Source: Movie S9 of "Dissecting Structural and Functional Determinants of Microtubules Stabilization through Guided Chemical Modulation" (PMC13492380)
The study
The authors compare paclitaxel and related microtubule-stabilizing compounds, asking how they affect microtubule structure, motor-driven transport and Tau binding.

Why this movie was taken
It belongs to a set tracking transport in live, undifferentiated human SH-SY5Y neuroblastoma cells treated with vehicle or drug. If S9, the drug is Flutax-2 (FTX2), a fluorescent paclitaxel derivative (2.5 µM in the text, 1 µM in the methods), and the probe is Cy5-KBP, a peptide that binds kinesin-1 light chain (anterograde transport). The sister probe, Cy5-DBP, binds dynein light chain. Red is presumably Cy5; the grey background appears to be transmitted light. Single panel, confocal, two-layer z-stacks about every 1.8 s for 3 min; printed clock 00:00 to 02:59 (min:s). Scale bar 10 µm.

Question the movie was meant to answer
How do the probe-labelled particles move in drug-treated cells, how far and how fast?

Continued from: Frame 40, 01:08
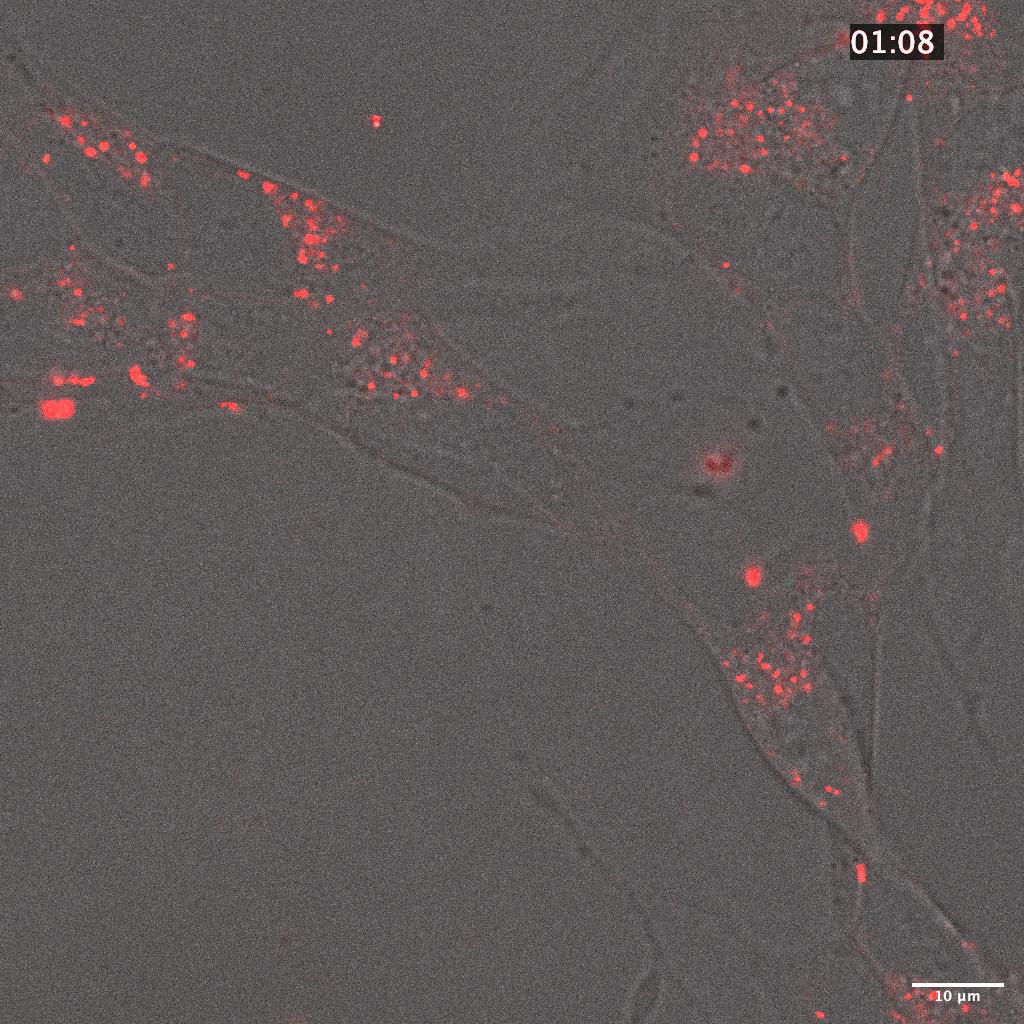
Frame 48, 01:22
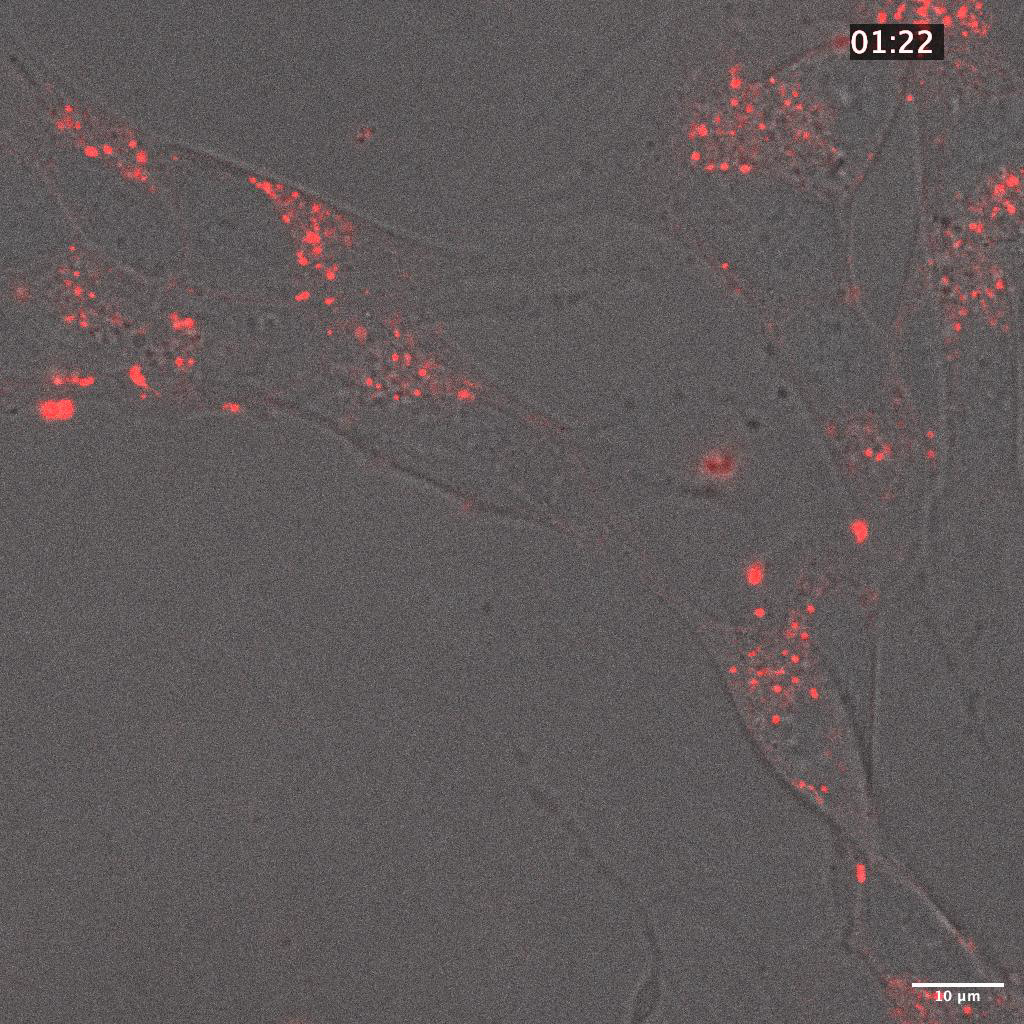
The small cell now shows the most striking behaviour: its edge vesicle shuttles. Between 01:10 and 01:18, it appears alternately at the two ends of the same 1.5 µm stretch of margin, with each crossing finished between frames, up to about 1 µm/s. Purified dynein and kinesin on one vesicle can produce such reversals by themselves (PMC10662051), so rapid switching between motors is plausible; a vesicle swinging on a tether or two similar vesicles taking turns in the focal slice could look alike. By 01:20 it rests about 2 µm from a dimmer neighbour.

In the left-hand cell whose vesicles line its upper margin, the outermost vesicle stays almost still until about 01:17, then closes on its neighbour by roughly 1.2 µm by 01:22. Dynein would suit an inward step, but local microtubule polarity is unknown and a tethered swing remains possible.

In the lower-right cell, the outward run does not continue: spots near the narrowing end now lie closer together, and none visibly enters the process. Another vesicle stands about 1.5 µm beyond the main cluster, perhaps carried out or newly in focus.

The left-hand cluster jostles without net travel, and the body in the narrow process remains fixed.

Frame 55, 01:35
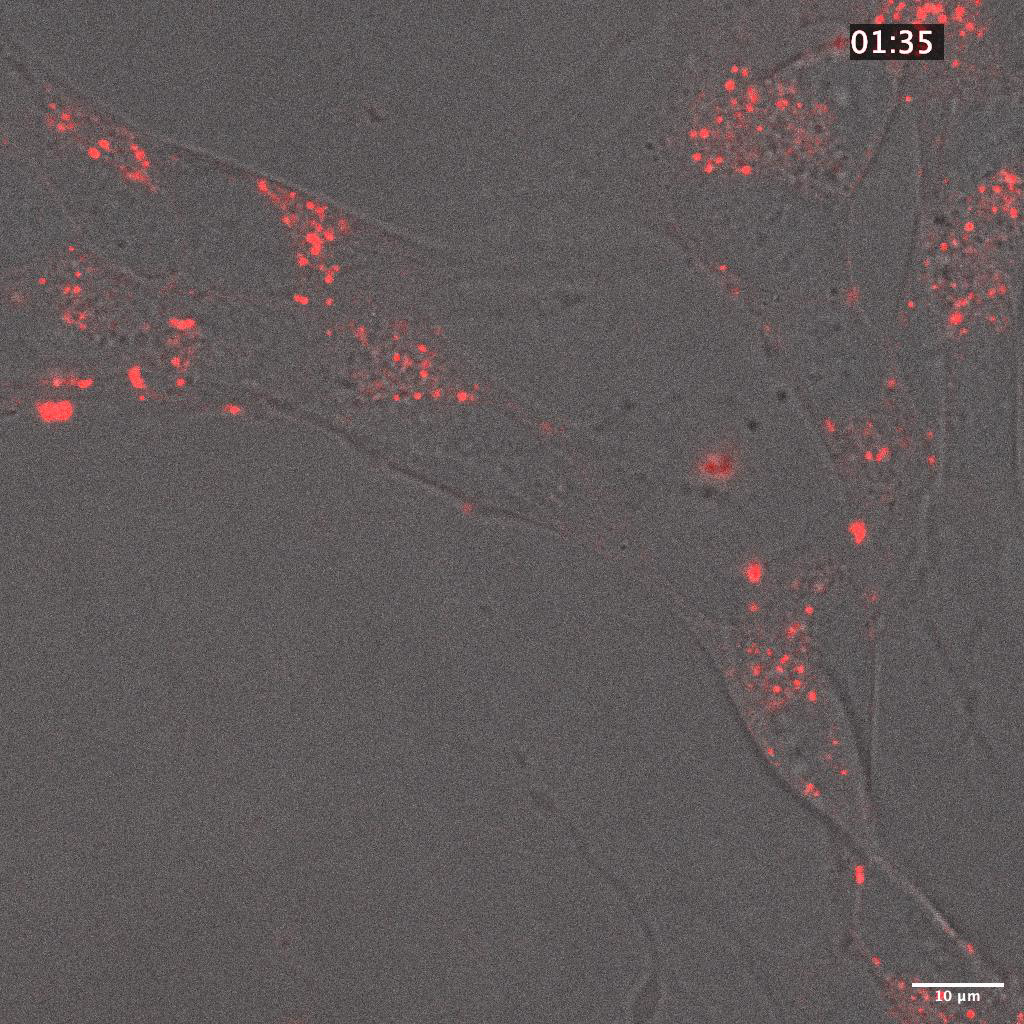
Vesicles in these cells still rearrange by a micrometre or two and then settle. In the lower-right cell, the vesicle standing beyond the main cluster goes back: it moves about 1.5 µm inward between 01:22 and 01:26, then stays at the cluster's edge. At roughly 0.4 µm/s, a motor pull is likely and dynein would suit its direction, but a recoiling tether is possible. Other spots along that cell's margins brighten without a traceable approach.

In the left-hand cell, one of two touching vesicles below the larger cluster fades where it is, while another brightens about 2 µm nearer the lower margin. Both are dimly visible at 01:26, so they are probably two vesicles crossing the focal slice rather than one moving.

In the neighbouring cell, the outermost vesicle along the upper margin is no longer distinguishable from its neighbour by 01:24, and the joined body stays put. This may be contact or docking, but the resolution cannot show fusion.

Below the bright body that stays fixed in the narrow process, two small vesicles appear in the thin branch by 01:27; one then moves about 1 µm down it, toward the next cell. A spot at the far end of the diagonal process brightens in place.

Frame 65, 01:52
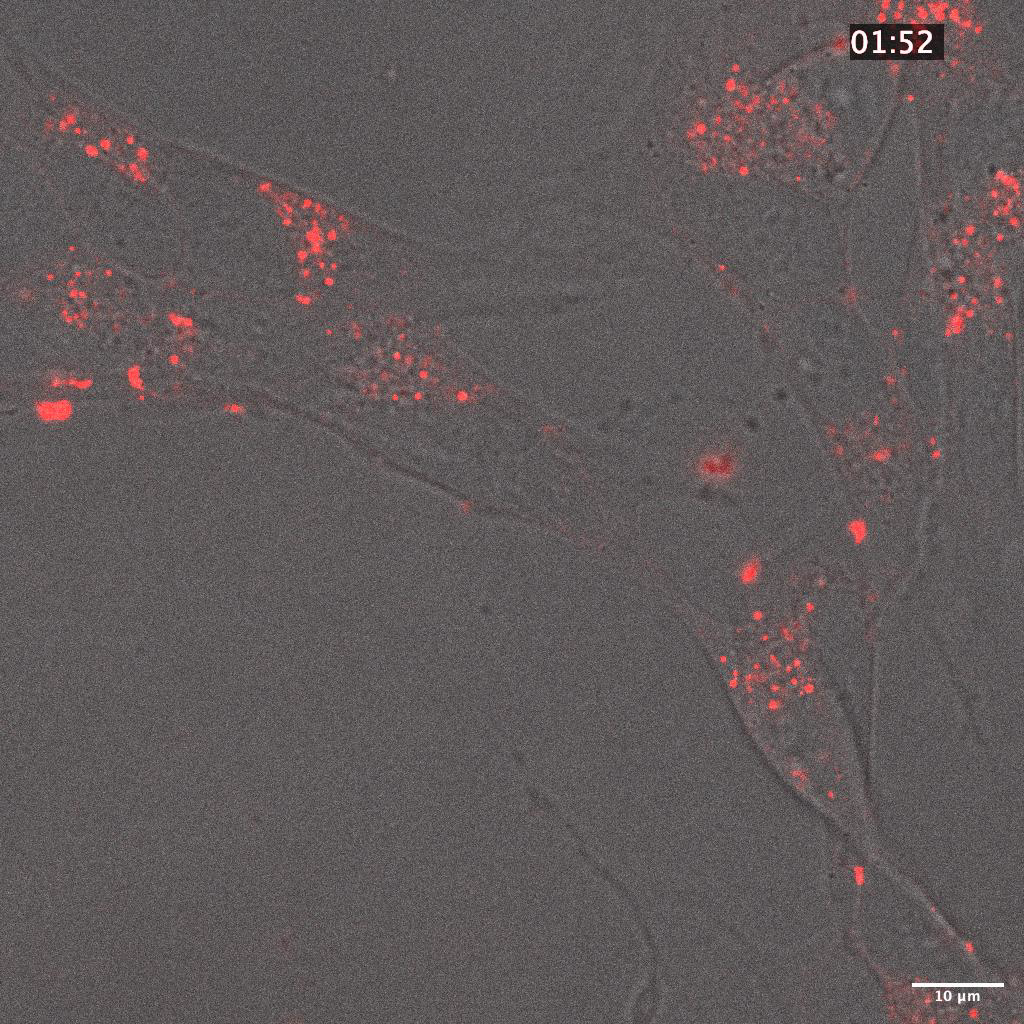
The lower-right cell now makes the fastest clear run so far. On its flank opposite the free margin, a vesicle that had been nearly still sets off around 01:40 and travels about 5 µm toward the vesicle cluster by 01:48, then is lost. It averages 0.6 µm/s, with the middle stretch above 1 µm/s, typical of an unhindered microtubule motor. An inward run would suit dynein if minus ends lie near the cell centre, but polarity was not imaged. Nearby, a spot at the narrowing end ends about 2 µm nearer the cluster and dimmer, though its identity is less certain.

A second run follows the thin branch below the fixed body in the narrow process. One vesicle covers nearly 3 µm between 01:40 and 01:45, about 0.5 µm/s, toward the cell at the branch's lower end, then stops. Cargo can therefore move through this branch even though the body above it never does.

In the left-hand cell, the vesicle nearer the lower margin dims in place after 01:40 without travelling, so focus explains its loss. In the cell whose vesicles line its upper margin, a faint spot appears about 2 µm beyond the outermost bright vesicle and fades by 01:52: two vesicles parting, or another entering focus.

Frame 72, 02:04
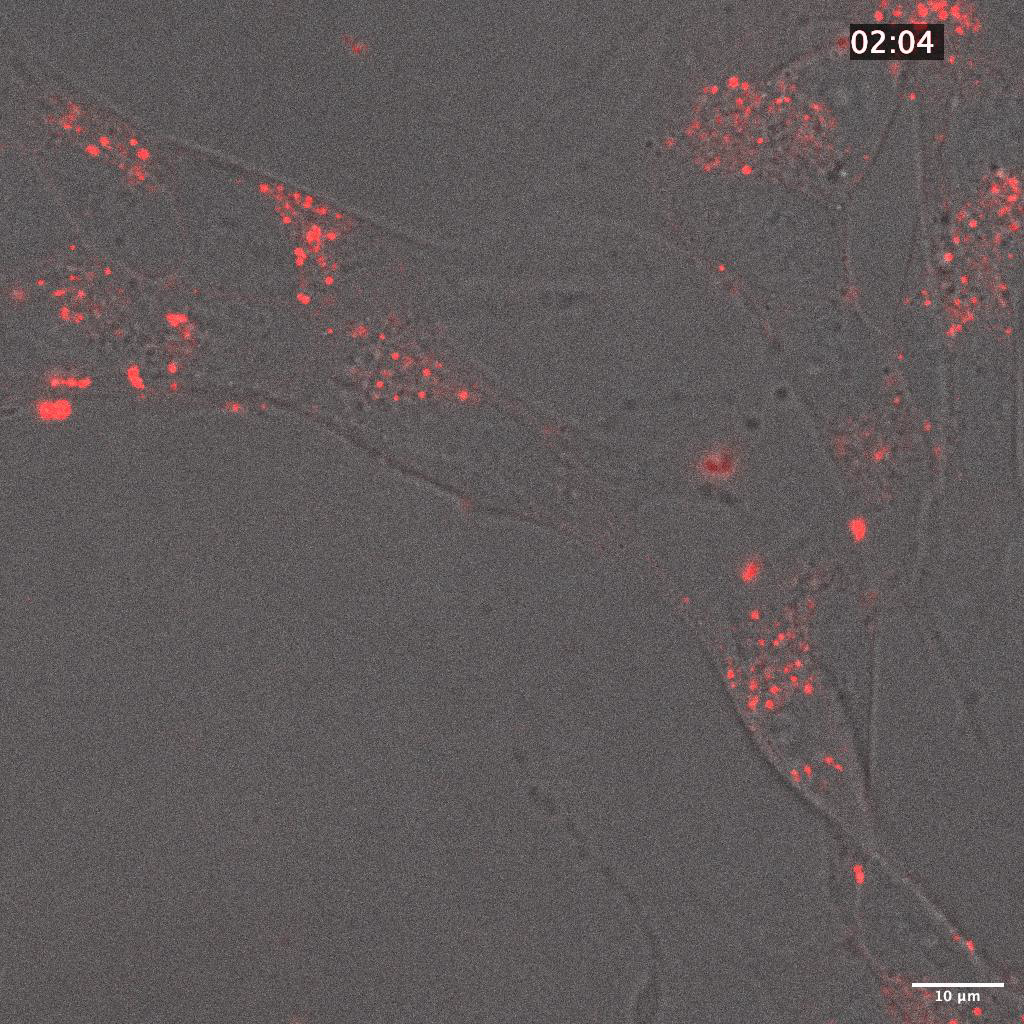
The small cell beside the long right-hand process gives this interval's clearest burst. Its two edge vesicles stay within about 1–1.5 µm of each other from 01:54, overlap at 02:01, then lie about 3 µm apart by 02:03. If the upper one came from that contact point, it moved roughly 2.4 µm between successive frames, above 1 µm/s. That suits a motor pull following a pause and release. Kinesin or dynein could do this, since local microtubule polarity is unknown. The clean separation argues against fusion.

The lower-right cell moves vesicles in both directions at once. On the flank opposite the free margin, one travels about 2.5 µm toward the narrowing end between 01:59 and 02:02, near 0.7 µm/s, before it is lost among its neighbours. The vesicle nearest the process comes the other way, about 2.5 µm inward from 01:57 to 02:02, near 0.5 µm/s. These moves bring spots together into a short row, and none enters the process. Opposite runs a few micrometres apart need either both motor types or microtubules of mixed polarity.

A new particle outside the cells drifts about 6 µm in 10 s, a warning that speed alone does not identify motor transport. Most clustered vesicles stay local, and the body in the narrow process remains fixed.

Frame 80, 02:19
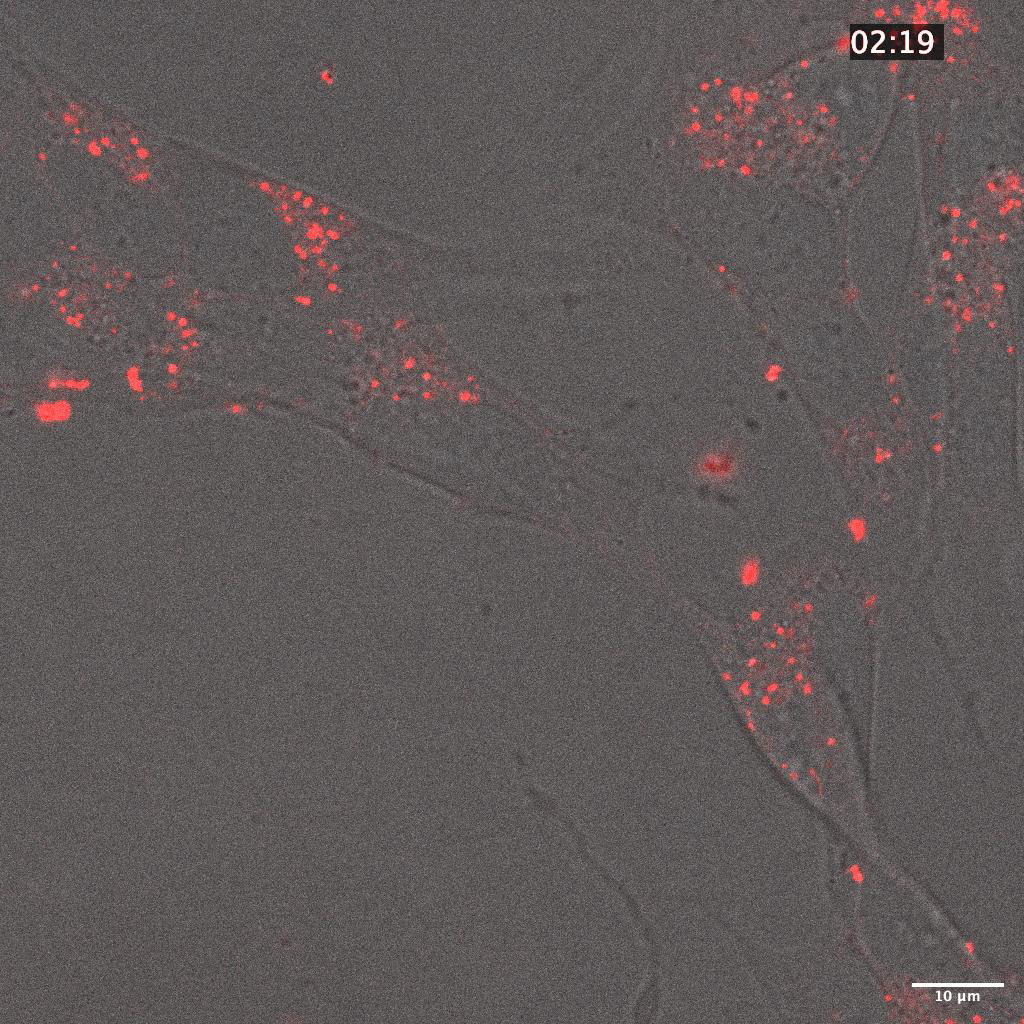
The lower-right cell now shows inward motion at both ends of its vesicle cluster. On the side facing the long extension, a small vesicle moves about 3.5 µm toward the cluster between 02:04 and 02:10, then fades. That averages about 0.6 µm/s, within the motor-driven range. Near the opposite, narrowing end, the short row breaks up: one vesicle appears to step about 2 µm toward the cluster between 02:12 and 02:13, then nearly stops. Dynein would suit both moves if microtubule minus ends lie near the cell centre, but polarity is unknown, and crowded neighbours make the second identity less certain. Spots also emerge along the cell margin without a traceable approach, so outward cargo cannot be excluded.

In the left-hand cell, a small vesicle leaves the edge of the upper cluster at about 02:15 and crosses the gap toward the next cluster, about 2.4 µm by 02:18. At nearly 0.7 µm/s in even steps, it moves as a motor-driven run should.

The small cell's two edge vesicles stay about 3 µm apart after their burst, and the body in the narrow process remains fixed. Particles outside the cells sharpen, blur and drift, probably debris.

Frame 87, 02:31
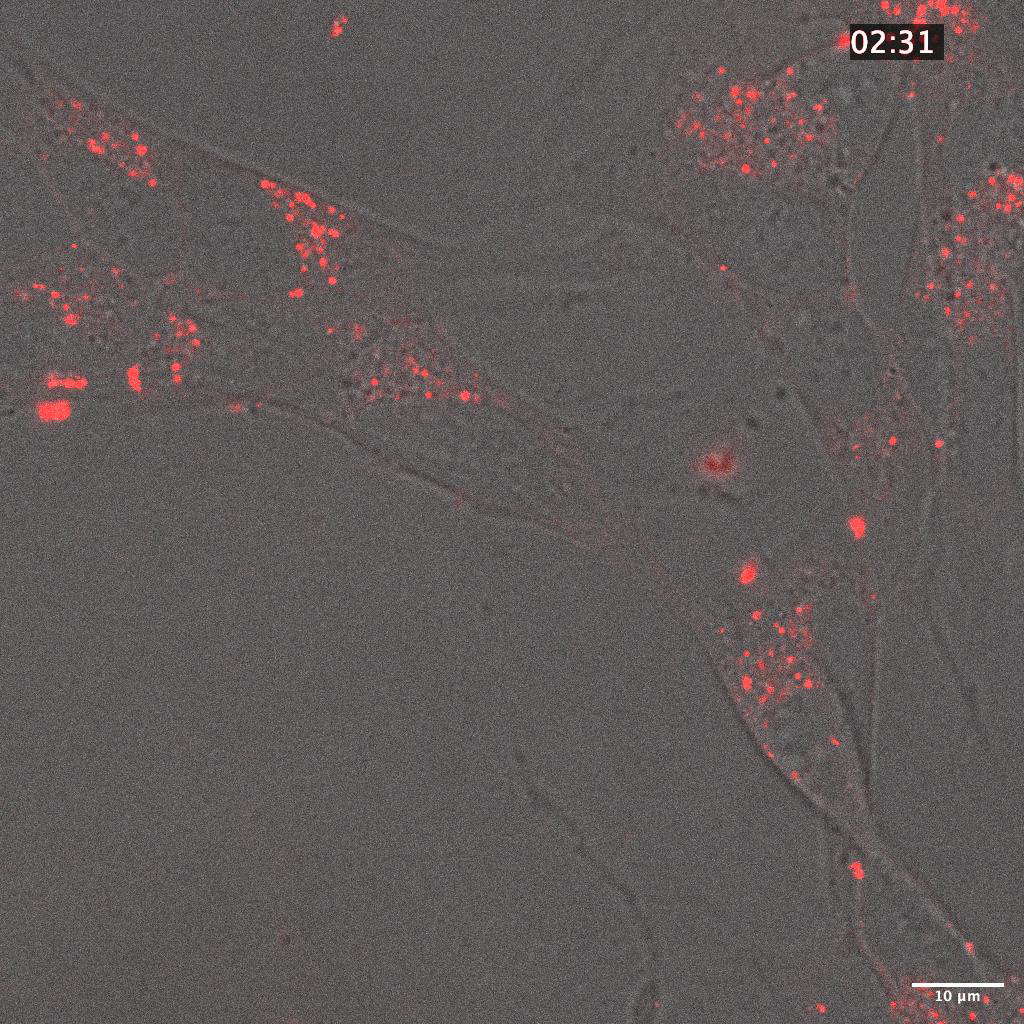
Motion slows in several cells from bursts to a creep. In the left-hand cell, the vesicle crossing between clusters covers another 1.5 µm or so by 02:27, near 0.2 µm/s, then is lost. Its whole visible run is about 4 µm, and it slows as it nears the second cluster. In the small cell, a bright vesicle hardly moves until about 02:24, then advances roughly 1.5 µm toward the edge by 02:31. At about 0.2 µm/s, it could be pulled by a motor against drag, tethers or an opposing motor, but cytoplasmic movement could also carry it. A dimmer neighbour does not follow, which argues against the whole cell shifting. At that edge, the lower vesicle stays put, while the upper one shifts about 1.5 µm outward at 02:20 and creeps on another micrometre as it dims.

In the upper-left cell, the lowest vesicle of the cluster edges about 1.4 µm farther out. In the lower-right cell, a body near the narrowing end, drawn out to about 3 µm at 02:20, gathers into a round spot at its process-side end by 02:25 and then fades. No exit into the process is seen. The body in the narrow process remains fixed.

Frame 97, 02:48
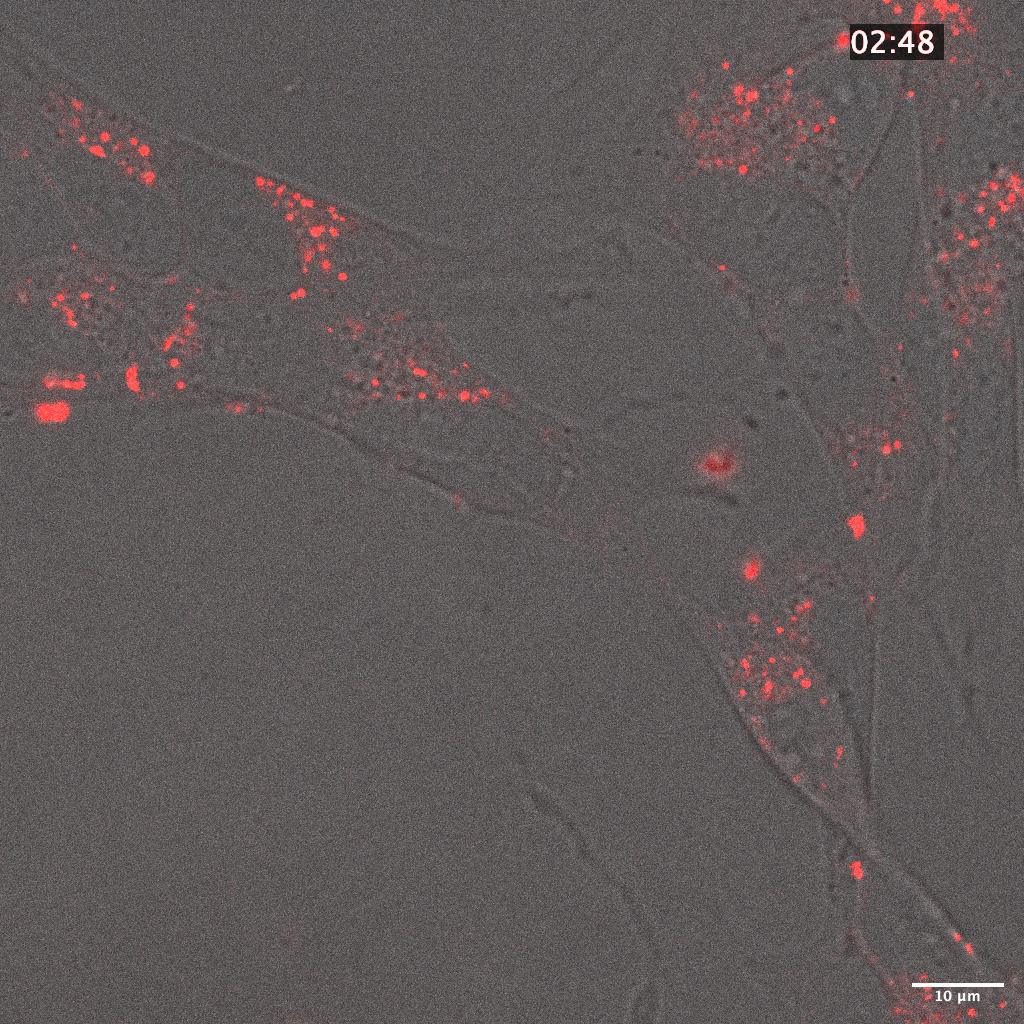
The central cell of the left-hand group draws a vesicle slowly inward. It becomes distinct at about 02:34 in the taper, roughly 3.4 µm beyond a bright vesicle that stays put at the cluster's edge, and creeps back until it lies about 2 µm from it by 02:48. At about 0.1 µm/s, this is too slow for uninterrupted motor running; a motor working against a tether or opposing motors, or drifting cytoplasm, could explain it. A fainter spot about 4 µm out becomes visible by 02:46 and probably entered focus, because that path already held faint signal.

In the left-hand cell, two touching vesicles part to about 2 µm by 02:40 and then barely separate further: another short pull or released tether. The vesicles above them stretch into a slanted row by 02:48.

In the lower-right cell, one vesicle ends about 1 µm nearer the process, averaging under 0.1 µm/s. A second spot appears near the process's far end by about 02:43, without a visible run, and then holds close to the bright spot already there. The body higher in the narrow process remains fixed, and the small cell's remaining edge vesicle is lost.

